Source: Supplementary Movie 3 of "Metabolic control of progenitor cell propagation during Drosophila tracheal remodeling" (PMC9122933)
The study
The authors image tracheal progenitor cells in living Drosophila at the start of pupariation, when the larval airway tubes are remodeled, and test which genes affect their behavior. At 0 h after puparium formation (APF) the progenitors of interest lie in two tracheal segments, Tr4 and Tr5.

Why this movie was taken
It compares control with RNAi knockdown, driven in the trachea by btl-Gal4, of yki (transcription coactivator), dally and dlp (heparan sulfate proteoglycans), Ncad (cell adhesion molecule) or sd (DNA-binding partner of Yki). Six stacked, labeled panels, top to bottom: control, ykiRNAi, dallyRNAi, dlpRNAi, NcadRNAi, sdRNAi. Red is P[B123]-RFP-moe, an RFP-moesin reporter that labels tracheal progenitors. White pupae were imaged by confocal microscopy through the cuticle. The printed clock runs 00:00 to 05:00, most likely hours:minutes from about 0 h APF, with 31 frames (about 10 min apart). Scale bar 300 µm. Body orientation is not stated for the movie.

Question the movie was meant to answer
How do the position and shape of the labeled progenitor groups change over time in each genotype, and do the genotypes differ?

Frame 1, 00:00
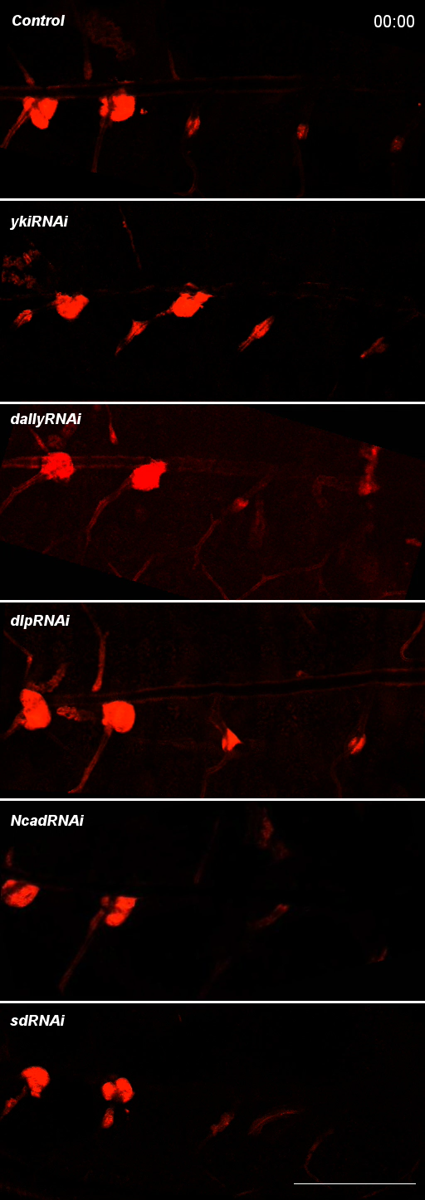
Tracheal progenitors are the imaginal cells that rebuild the fly's airways at metamorphosis. They sit in segmental niches beside the larval tubes. From other work, Tr4 and Tr5 progenitors leave their niches at pupariation and crawl posteriorly along the dorsal trunk, the main longitudinal airway, drawn by the FGF ligand Branchless [PMC7050688, PMC12148326]. Their descendants replace the degenerating posterior trachea. The movie asks which genes this needs. Yki with its DNA partner Sd controls transcription, Dally and Dlp can shape the spread and reception of ligands such as FGF, and Ncad could hold the migrating cells together.

At the start, the progenitors have not visibly spread. In every genotype, RFP-moesin marks two large, compact groups, presumably Tr4 and Tr5, joined to slender side branches. In the control they lie against the faintly outlined dorsal trunk. The trunk ahead, probably posterior, is free of bright cells, with only small labelled groups below it in further segments.

Thus all the knockdowns still form progenitor groups. The groups are not identical: some in the Ncad and sd knockdowns look lobed, and the Tr5 group in both covers only about 70% of the control's area. Because btl-Gal4 probably acts before pupariation, earlier growth could contribute, as could animal variation, depth and mounting. Migration itself remains untested.

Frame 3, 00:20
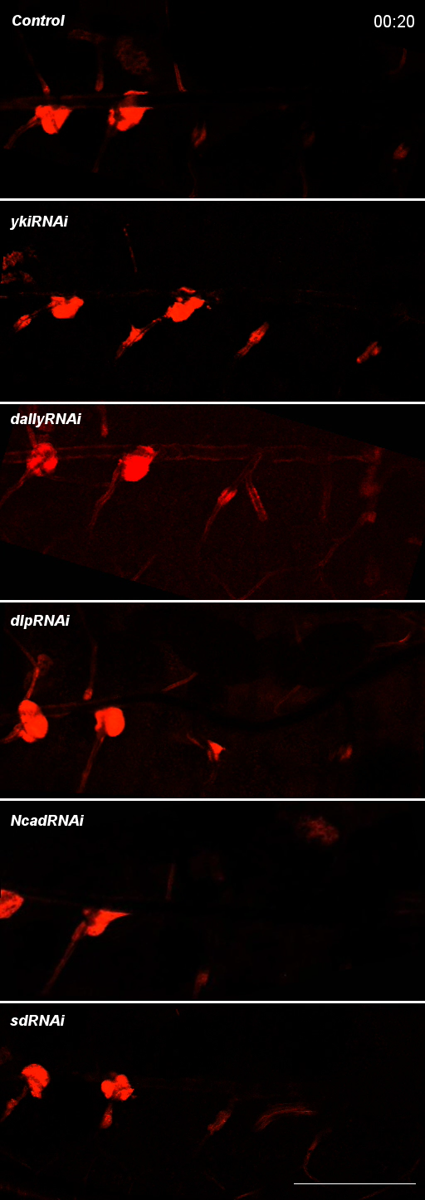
The progenitors are beginning to reshape against the dorsal trunk, but no group has yet left its niche. In the control, the presumed Tr5 group now lies flatter along the trunk, and the thin labelled strip on the trunk's far side has become a broader cap. Its cells are probably spreading around the tube, which they would use as a track, though a slight roll of the animal could also expose more of them.

The clearest change is in the Ncad knockdown, where the Tr5 group draws its blunt corner into a tapered point along the trunk over the first 10 minutes and keeps it. So reduced Ncad does not block this first polarization. The dlp groups stay rounded, while the yki, dally and sd groups change only slightly; 20 minutes is too short to call any of them a defect.

The dlp trunk bows sharply while its progenitors stay compact, so this is probably body movement or tube slackening rather than migration.

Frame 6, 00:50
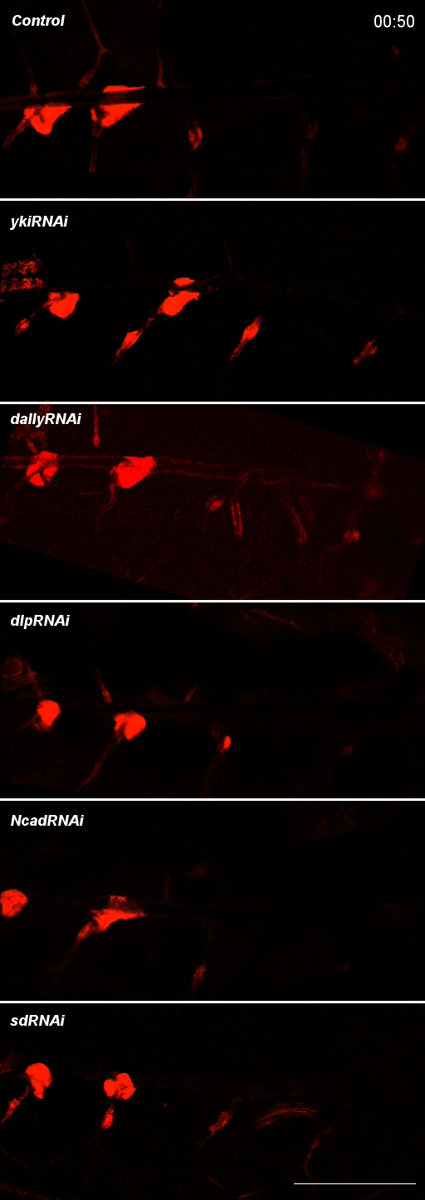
The progenitors are now wrapping around and stretching along the dorsal trunk, the first clear directional spreading. In the control, the presumed Tr5 group extends pointed fronts along both sides of the tube and the far-side cap steadily lengthens, while Tr4 also flattens into a wedge. This persistent growth of both edges favours real spreading over the animal roll I considered earlier. The cells probably use actin-driven protrusions with the tube as substrate, though RFP-moesin at this scale cannot resolve them.

The Ncad Tr5 group keeps its point and, from 00:40, shows ragged labelled cells across the trunk, so these cells also appear to encircle it. In the dally knockdown, Tr5 gains a blunt posterior corner; in yki, the far-side patch enlarges modestly. The sd groups remain lobed with no front. The dlp groups stay blunt, but their changing apparent size and the trunk's rapid straightening point to movement or focus shifts, so shrinkage cannot be inferred. These are early differences in timing, not yet established defects.

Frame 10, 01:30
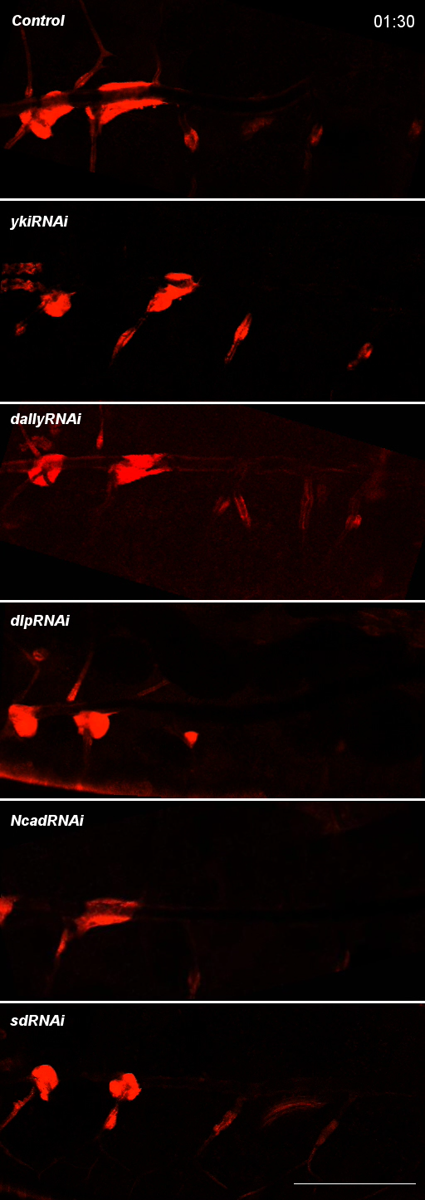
The control progenitors have moved from wrapping the dorsal trunk to advancing along it. The Tr5 group now forms two long streams, one on each side of the tube, and between 00:50 and 01:30 their fronts gain roughly 70 µm on the labelled side branches, while the rear stays at the niche. The group is thus elongating with its front leading, probably by crawling and rearrangement, since division alone would be unlikely to stretch it this fast. Tr4 spreads less.

The Ncad Tr5 cells turn their ragged far-side patch into a continuous band as long as the near-side one, with dimmer cells between, so reduced Ncad still permits encirclement. The dally Tr5 group grows two tips along the tube, but advances less than control. In yki, the far-side patch enlarges with little posterior gain. The sd groups remain lobed and frontless. The dlp Tr5 group stays round, with a thin spike along the trunk only at 01:30, as the animal shifts; it may be a first protrusion, but needs confirmation. With one animal each, these lags remain suggestive.

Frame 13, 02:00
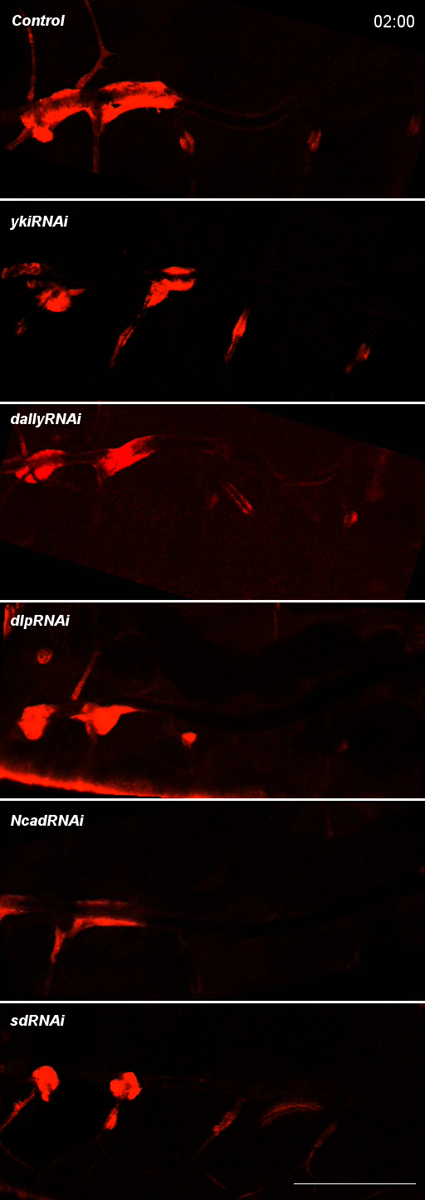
The control progenitors are now covering the dorsal trunk as well as advancing along it. Labelled cells fill the dark gap between the Tr5 streams, joining them into a nearly continuous sleeve whose front gains roughly another 30 µm. Tr4 lengthens until its front almost meets the Tr5 niche. Following cells probably spread around the tube behind the leading ones, although changing focus could expose more of this face.

In the dlp knockdown, the Tr5 spike persists and broadens into a tapered front, confirming a real but delayed protrusion. The yki Tr4 group also extends a pointed front, while its Tr5 cells align along both sides of the trunk with little forward gain. These two knockdowns therefore slow spreading without preventing polarization.

The dally cells fill in between their two tips, but trunk bending obscures their advance. Ncad streams lengthen modestly; their dimming may reflect focus. The sd groups remain essentially unchanged, making their lack of a front increasingly distinct.

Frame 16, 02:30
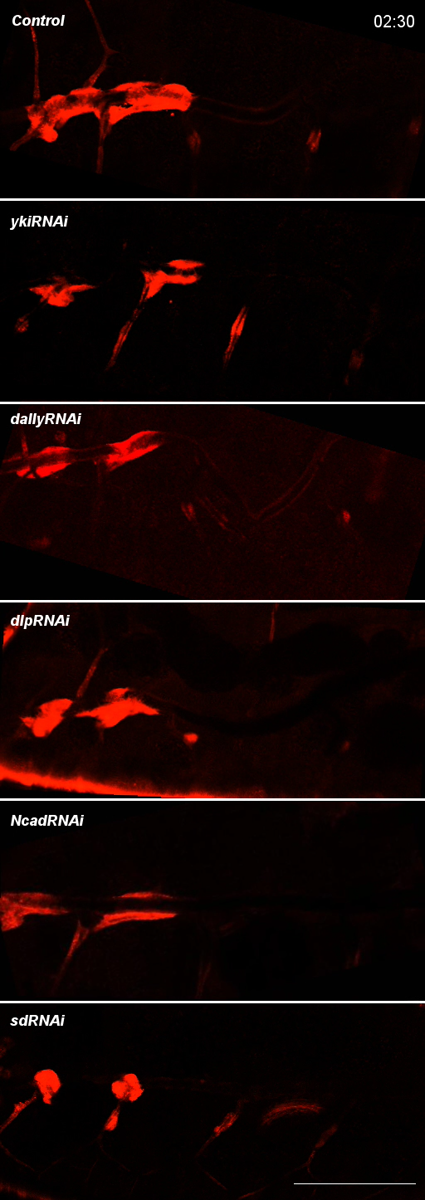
The progenitors delayed by dlp knockdown are now wrapping around and moving along the dorsal trunk, so reduced Dlp postpones migration rather than abolishing it. The dlp Tr5 group flattens against the tube and its front gains about 40 µm while its rear tip and the next segmental group hold nearly still. A ragged fringe crosses the trunk and labelled cells appear on the far side, probably reached by protrusive cells.

The control sleeve stays closed, but its blunt front gains only about 15 µm once the drift of its side branches is discounted, so its advance has slowed.

The yki cells keep creeping, with the far-side Tr5 stream now slightly ahead of the near-side one. The yki Tr4 group becomes two-pointed: its posterior tip gains about 25 µm while a second tip grows about 20 µm anteriorly along the trunk, although its side branch barely moves. This spreading in both directions could mean weaker directional control; in other work, loss of the fat-body signal Upd2 makes these progenitors migrate both ways [PMC12148326].

The Ncad panel shifts mostly as a whole, with little net gain; its streams brighten again, which supports focus as the cause of their earlier dimming. The dally trunk folds into a sharp V ahead of a Tr5 front that barely advances relative to its own rear, and could alter the cells' path. The sd groups stay rounded and frontless.

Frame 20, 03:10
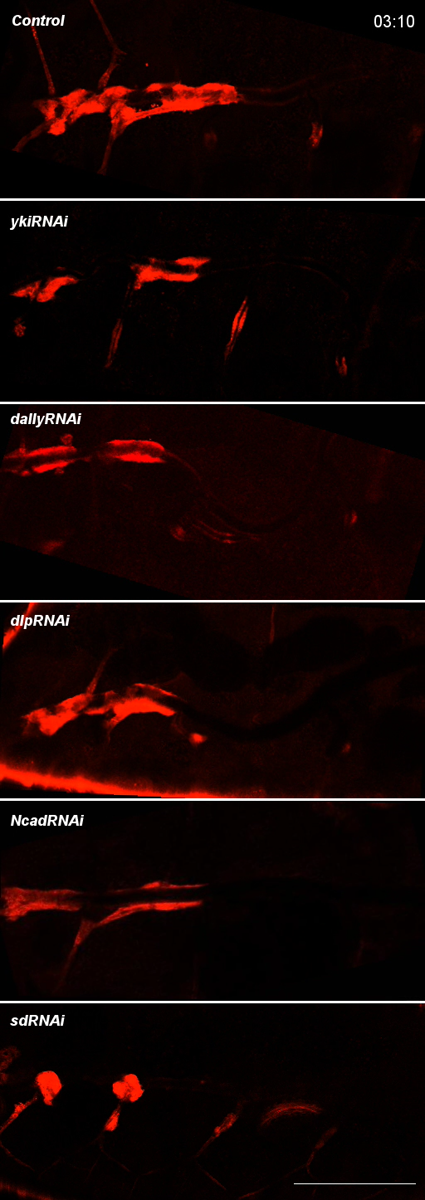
The control progenitors have resumed their advance along the dorsal trunk, gaining roughly 75 µm relative to the Tr5 side branch, so the slowing I noted at 02:30 was only a pause. Dark gaps reopen in the sleeve behind the front, probably because cells thin out as the group stretches, although focus could contribute.

The Ncad cells also speed up: their near-side stream gains about 50 µm, and a thin far-side file draws out and overtakes it. Ncad knockdown therefore leaves both sides able to migrate, perhaps with more independent fronts. The dlp Tr5 group gains about 30 µm, while its ragged far-side cells become a second pointed stream and Tr4 stretches toward the Tr5 niche, still resembling an earlier control stage.

The yki group elongates modestly. The dally trunk relaxes from its sharp fold into a smooth curve, yet its cells barely advance, which weakens the fold as the sole cause of their lag. The sd groups remain rounded and stationary.

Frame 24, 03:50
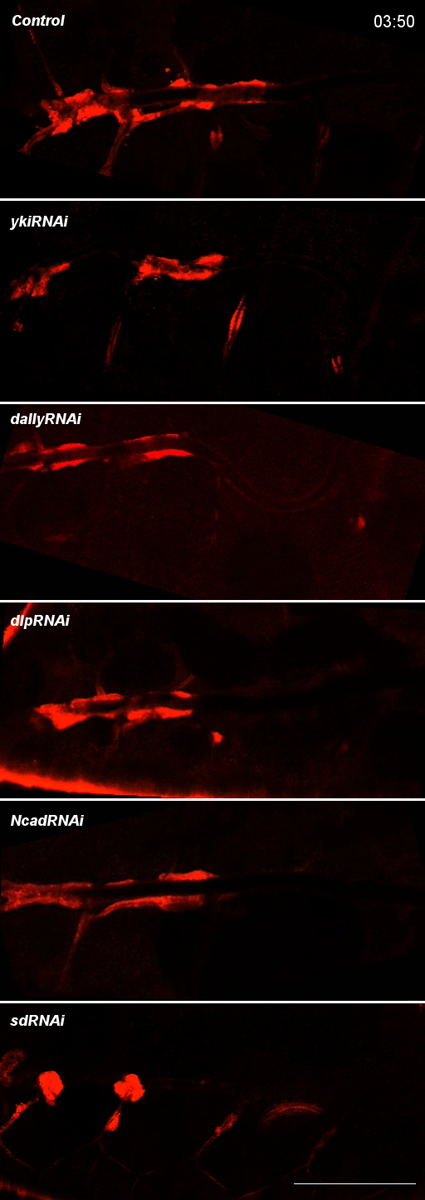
The control progenitors keep advancing along the dorsal trunk while thinning behind the front. Their leading edge gains roughly 40 µm beyond the drift of the Tr5 side branch, and the sleeve reopens into two streams flanking the dark tube, probably because stretching outpaces resupply, although focus may contribute.

The Ncad bright far-side cohort thickens and moves forward about 40 µm as a unit, leaving sparse cells behind. The bright part of the near-side stream ends at the next segment's side branch, but from 03:30 dim labelled cells appear along the trunk beyond it, so some cells have probably passed this junction. Weaker adhesion might loosen the file, yet the control streams also break up, so detachment is not specific evidence.

The yki group elongates by roughly 45 µm. The dally group now also stretches, by about 30 µm, as its trunk straightens, so its earlier near-arrest was at least partly a delay. The dlp streams separate along the straightening tube and Tr4 closes on Tr5. The dlp front gains at most about 20 µm on its own side branch and nothing on the next segmental group, so most of its apparent advance is drift. The sd groups remain compact and stationary.

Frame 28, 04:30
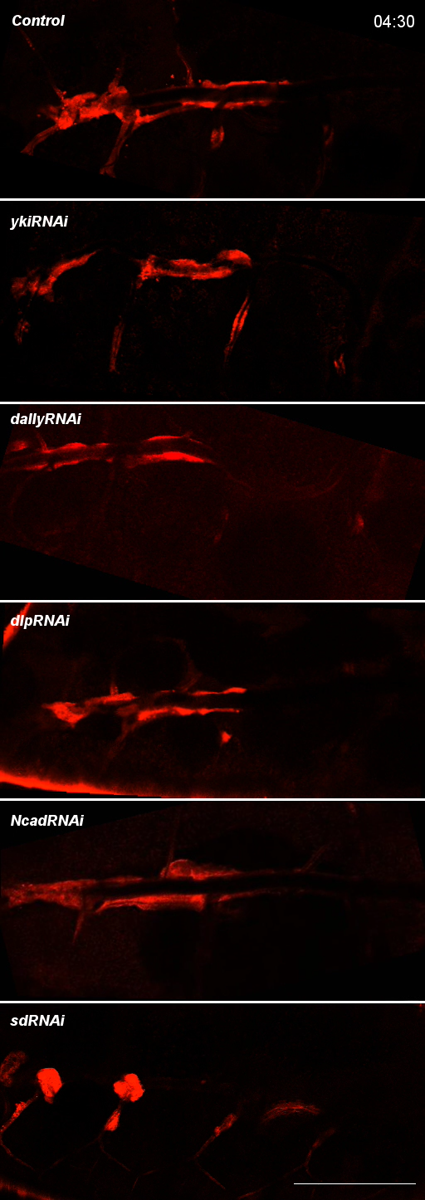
The progenitors delayed by dlp knockdown now catch up quickly. Both dlp Tr5 streams draw into thin, beaded files that advance steadily past the next segmental group, gaining roughly 95-110 µm after subtracting its drift. The leading control stream gains only some 40 µm in the same time, less than the roughly 75 µm it covered in the 40 minutes before 03:10. Dlp-depleted cells can therefore migrate fast once under way, at a pace nearer to the control's own earlier burst, and their lag so far lay mainly in starting. The files probably thin because leading cells move faster than followers resupply them.

The yki and dally fronts gain about 50 µm, and yki Tr4 lengthens toward Tr5. These cells now match control speed but remain behind in position.

In the Ncad knockdown, the far-side cohort keeps its rear at a side branch, where it swells, while its tip extends about 50 µm. Cells probably accumulate or spread at this junction. On the near side, the dim file beyond the opposite side branch brightens and lengthens, leaving a dark interruption at the branch itself. The control near-side stream shows a similar break where its side branch joins, so the interruption is not special to Ncad loss.

The sd groups remain compact and stationary, the one sustained failure to migrate here, though in a single animal.

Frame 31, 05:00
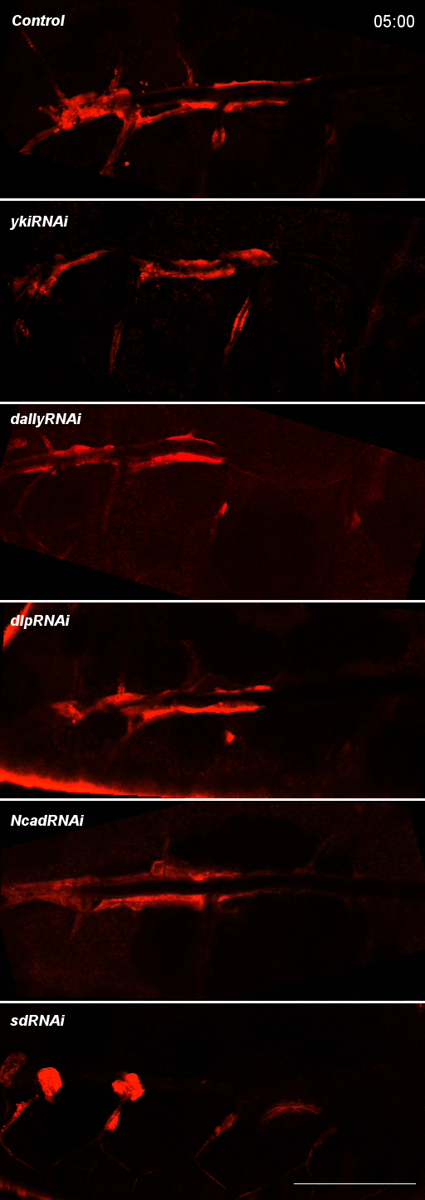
The control progenitors are still advancing along the dorsal trunk as the movie ends. Both streams gain roughly 40-60 µm, fed by a crowded niche region behind them, and the far-side file leads.

In the dlp knockdown, the sprint slows to about 35-50 µm, now no faster than control. The beaded near-side file fills into a thick, continuous band while the rear Tr4 cluster shrinks, so followers are probably moving forward to resupply it. The yki front sharpens and gains about 45 µm, and dally about 30 µm.

The Ncad far-side swelling settles around its side branch, bulging on the rear side, while its tip barely gains. The near-side file beyond the opposite branch persists and stays bright, so cells there have probably passed the junction.

The sd groups never leave their niches. Over five hours, yki and dally knockdowns slow migration throughout, dlp mainly delays its start, and Ncad permits it, with fronts ending near the control's. Sd's stronger effect than Yki's could reflect knockdown strength or other Sd partners; one animal each cannot decide.

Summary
Tracheal progenitors wait in niches beside the larval airway. From other work, at pupariation the Tr4 and Tr5 groups crawl posteriorly along the dorsal trunk, guided by Branchless/FGF, and help rebuild the posterior trachea [PMC7050688]. At 00:00 every genotype had compact labelled groups. By 00:50 control Tr5 cells had begun wrapping the trunk. They formed two streams by 01:30 and a nearly closed sleeve around 02:00-02:30. The sleeve reopened as its front moved on, probably because cells thinned out faster than followers replaced them. By 03:10 Tr4 cells had reached the Tr5 niche, and by 05:00 the fronts lay well beyond the next segmental group.

The Ncad-knockdown cells polarized and encircled the trunk early. The yki and dally groups spread more slowly, and the yki Tr4 group grew tips both anteriorly and posteriorly around 02:30. The dlp group stayed rounded until about 01:30, then formed streams by 03:10 and advanced quickly after 03:50. The sd groups kept their compact, lobed form throughout. The smaller groups in further segments also stayed near their starting places.

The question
The movie answers this partly. Labelled groups change from compact clusters to long streams in every genotype except sd knockdown, whose failure to leave the niche is clear from 00:50 to 05:00. At 02:30 the control has a long sleeve, Ncad has paired streams, and yki, dally and dlp lag. Over five hours, the control fronts gain roughly 310-370 µm on the Tr5 side branch. Ncad gains about 280-320 µm, dlp about 280 µm (more against the next segment), yki about 200 µm and dally 160-200 µm. Dlp's effect thus looks mainly like a delayed start. The authors call Ncad migration impaired too, but this animal shows at most a small deficit. With one animal each, shifting bodies and unmeasured knockdown, the intermediate differences are suggestive, and the movie does not show mechanism.

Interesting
First, the sd animal's trachea hardly shifts: its next-segment landmark strays only about 13 µm in five hours, against roughly 70-110 µm in control, yki, dally and dlp. In the companion movie of blocked FGF receptor (btlDN), where progenitors also fail to leave, the landmark still drifts about 55 µm, so stillness need not follow from failed migration. The sd arrest could therefore reflect a stalled or younger animal as well as a cell defect. Small group size alone is a poor explanation, since equally small Ncad groups migrate. I am confident of the stillness and unsure of the cause. Scoring heartbeat and later pupal landmarks, and depleting sd only in progenitors, would separate these.

Second, dlp-depleted cells start late but then gain about 95-110 µm between 03:50 and 04:30, over twice the control in that interval and somewhat above the control's own best 40 minutes (about 75 µm). Dlp might matter more for starting to respond to FGF than for crawling. This is a moderate-confidence reading from one animal. Imaging FGF signalling reporters with front speed in many animals, plus rescue, would test it.

Third, Ncad-depleted far-side cells gather at a side branch between 04:30 and 05:00. The companion movie of migrating progenitors without any knockdown shows far-side cells thickening beside a dorsal branch from about 04:00 and bulging off the trunk by 04:30, so branch junctions may slow or divert normal cells too. An Ncad role there is unsupported so far. Single-cell tracking at junctions in control and knockdown would test it.

